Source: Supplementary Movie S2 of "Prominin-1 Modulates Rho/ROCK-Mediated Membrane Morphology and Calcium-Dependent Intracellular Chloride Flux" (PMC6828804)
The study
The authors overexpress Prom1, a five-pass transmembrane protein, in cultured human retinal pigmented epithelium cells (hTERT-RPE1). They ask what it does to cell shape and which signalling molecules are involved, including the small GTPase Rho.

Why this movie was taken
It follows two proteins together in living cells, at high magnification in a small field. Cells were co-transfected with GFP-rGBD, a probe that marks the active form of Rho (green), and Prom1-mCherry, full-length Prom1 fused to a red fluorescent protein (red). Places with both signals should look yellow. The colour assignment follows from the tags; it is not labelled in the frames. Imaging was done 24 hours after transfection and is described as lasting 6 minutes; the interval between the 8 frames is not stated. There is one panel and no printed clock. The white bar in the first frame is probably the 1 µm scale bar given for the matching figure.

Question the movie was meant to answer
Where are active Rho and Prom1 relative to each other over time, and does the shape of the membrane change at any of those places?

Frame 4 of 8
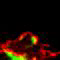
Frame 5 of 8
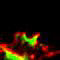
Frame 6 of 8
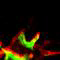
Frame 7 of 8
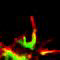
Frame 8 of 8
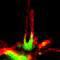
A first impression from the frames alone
Two separate Rho and Prom1 spots appear before the two arms and two processes, as if they marked the sites. Seen: in frame 4 the arch patch has recovered and a weak second spot with Prom1 overlap appears about 1.4 µm away on the opposite flank. In frame 5 a Rho band joins those positions, the membrane between them sinks, and each end becomes an arm and then a process root (arch side by frame 7, opposite side by frame 8). Inference: paired sites could template paired processes, with contraction between them. This ordering is the movie's best hint that Rho localisation comes before shape change at a particular site. It is a single case, and membrane tilt could link or separate the spots.

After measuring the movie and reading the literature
Second Rho spot appears, then second fibre
In one small patch of one cell, a faint second spot of active Rho appears at a Prominin-1-rich edge one frame before the membrane folds into a U whose two arms each carry a fibre, but the spots move, and most other early spots lead to no traceable fibre, so they are not shown to mark fibre sites.

The claim that two Rho spots mark two fibre sites is not established, and the tests I could run mostly went against it. In this one fold, in one cell, 1 of 7 early Rho patches can be followed to a process, a second possibly, and 5 lead to none that I could trace. The green ends are about 1.3 µm apart in frame 4, 1.7 in frame 6 and 0.7 in frame 8, so the fibres do not stand where the spots were. The left spot is weak, lost at threshold 80. In frame 5 it has two possible green successors, 0.43 and 0.52 µm away; the nearest Prominin-1 corner favours the arm, from one pair of frames. Replicate folds, a volume marker and the control that the legend calls Fig. 4G are not available.

What is seen is nevertheless real. In frame 4 a 10-pixel green patch lies on the left, Prominin-1-rich limb, 1.4 µm from the arch patch, peak 87 against a background maximum of 42. Equally red filaments show almost no green, and the patch is plain in the published green panel. The dome has no notch in frame 4; in frame 5 a Rho band and a notch are both present, so which of those two comes first is unresolved. A process stands on the right arm in frame 7 and two stand in frame 8.

My preferred reading is one Rho-active zone switching on along one edge that folds inward, with its ends staying at moving corners from which fibres arise. That is inference. Cause, contraction and choice of site are untested. A focus or tilt contribution remains possible: Prominin-1 brightens at the left peak too, though mostly one frame before the green appears.

The central idea is already the source paper's: fibres began where active Rho met Prominin-1 in 25 of 31 cases, and at none of 36 Prominin-1-only areas. Fig. 4F shows these frames at one-minute steps, follows only the right arm, and marks the left peak as Rho-low until frame 3. Left over is one small unmarked detail: that same peak turns Rho-positive in frame 4, and its flank then forms the second arm. If the lineage holds, this fits the authors' rule and shows that 'negative' depends on when one looks.

RhoA activity before or during edge retraction is known. I found no report of paired Rho spots predicting paired fibres, in title-and-abstract searches only. The deciding test is faster imaging of many folds with a volume marker, scoring every early spot, including those that yield no fibre.

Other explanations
1. Local marking, the paper's proposal: a site that gains Rho plus Prom1 makes a fibre. About 25%. For: the authors' count 25/31 with Rho, 0/36 without; the arch patch leads to a process. Against: here 1 of 7 early patches is traceable to a process and at most 2 of 7; the roots move.
2. Optical or geometric: thick or tilted Prom1-rich membrane enters the focal plane and raises both colours. About 18%. For: Prom1 also rises at the left peak (maximum R 198 to 251 in frames 3-4, near saturation so the rise may be underestimated), and images are deconvolved. Against: the 5x5 Prom1 mean rose mostly a frame earlier (99, 140, 150 in frames 2-4) while green stayed 3, 4 and then jumped to 42. No volume marker, so not excluded.
3. Pre-existing fibres swing into view. About 5%. For: the frame-8 left process spans to row 0 within one interval and faint red lies above the fold in frame 6. Against: the right process lengthens from a short arm in frames 6-8.
4. Noise, bleed-through or compression: <2%.

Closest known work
Nearest: PMC6828804 (source, opened): same frames and same one-site claim. Left over: the unmarked second spot, at the authors' own Rho-low site, and the fold between spots; both n = 1. PMC10967083 (CD133 review, passages opened): repeats that CD133 colocalises with active RhoA at fibre initiation and that how they act together is unknown; nothing on pairs in the passages read. PMC8942371 (passages opened): high RhoA-GTP precedes retractions in HT1080 cells; no Prom1 or fibres in the passages read. PMC4766498 (passages opened): RhoA on at the edge during retraction in REF52 fibroblasts. PMC12113259 (passages opened): optogenetic recruitment of RhoA activators in RPE1 cells gives retraction or protrusion, the latter attributed to Cdc42 activation with RhoA sequestration. PMC10397319 (not opened, abstract only): PIP5K1A recruited to migrasome sites before they form; analogous site-marking in another structure.

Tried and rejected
TESTS THE CLAIM NEEDS. Do early spots predict processes? Run: 1 of 7 traceable, 2 of 7 at most; against. Do positions hold? Run: spacing roughly halves by frame 8; against. Unique successor of the left spot? Run: green 0.43 v 0.52 µm, unresolved; Prom1 corners 0.31 v 0.56 µm, favours the arm. Does Rho precede the notch? Run: spots precede it by one frame, but the joining band and notch appear together. Threshold robustness? Run: left spot holds at 40-60, fails at 80. Cannot be run: replicate folds, mCherry control (Fig. 4G not shown), volume marker, perturbation. Rejected explanations: bleed-through, noise, compression; drift. Intensities are display-scaled and saturated in the fold, so band amounts were not compared; codec block edges at rows 16 and 32 make exact tip heights unreliable.

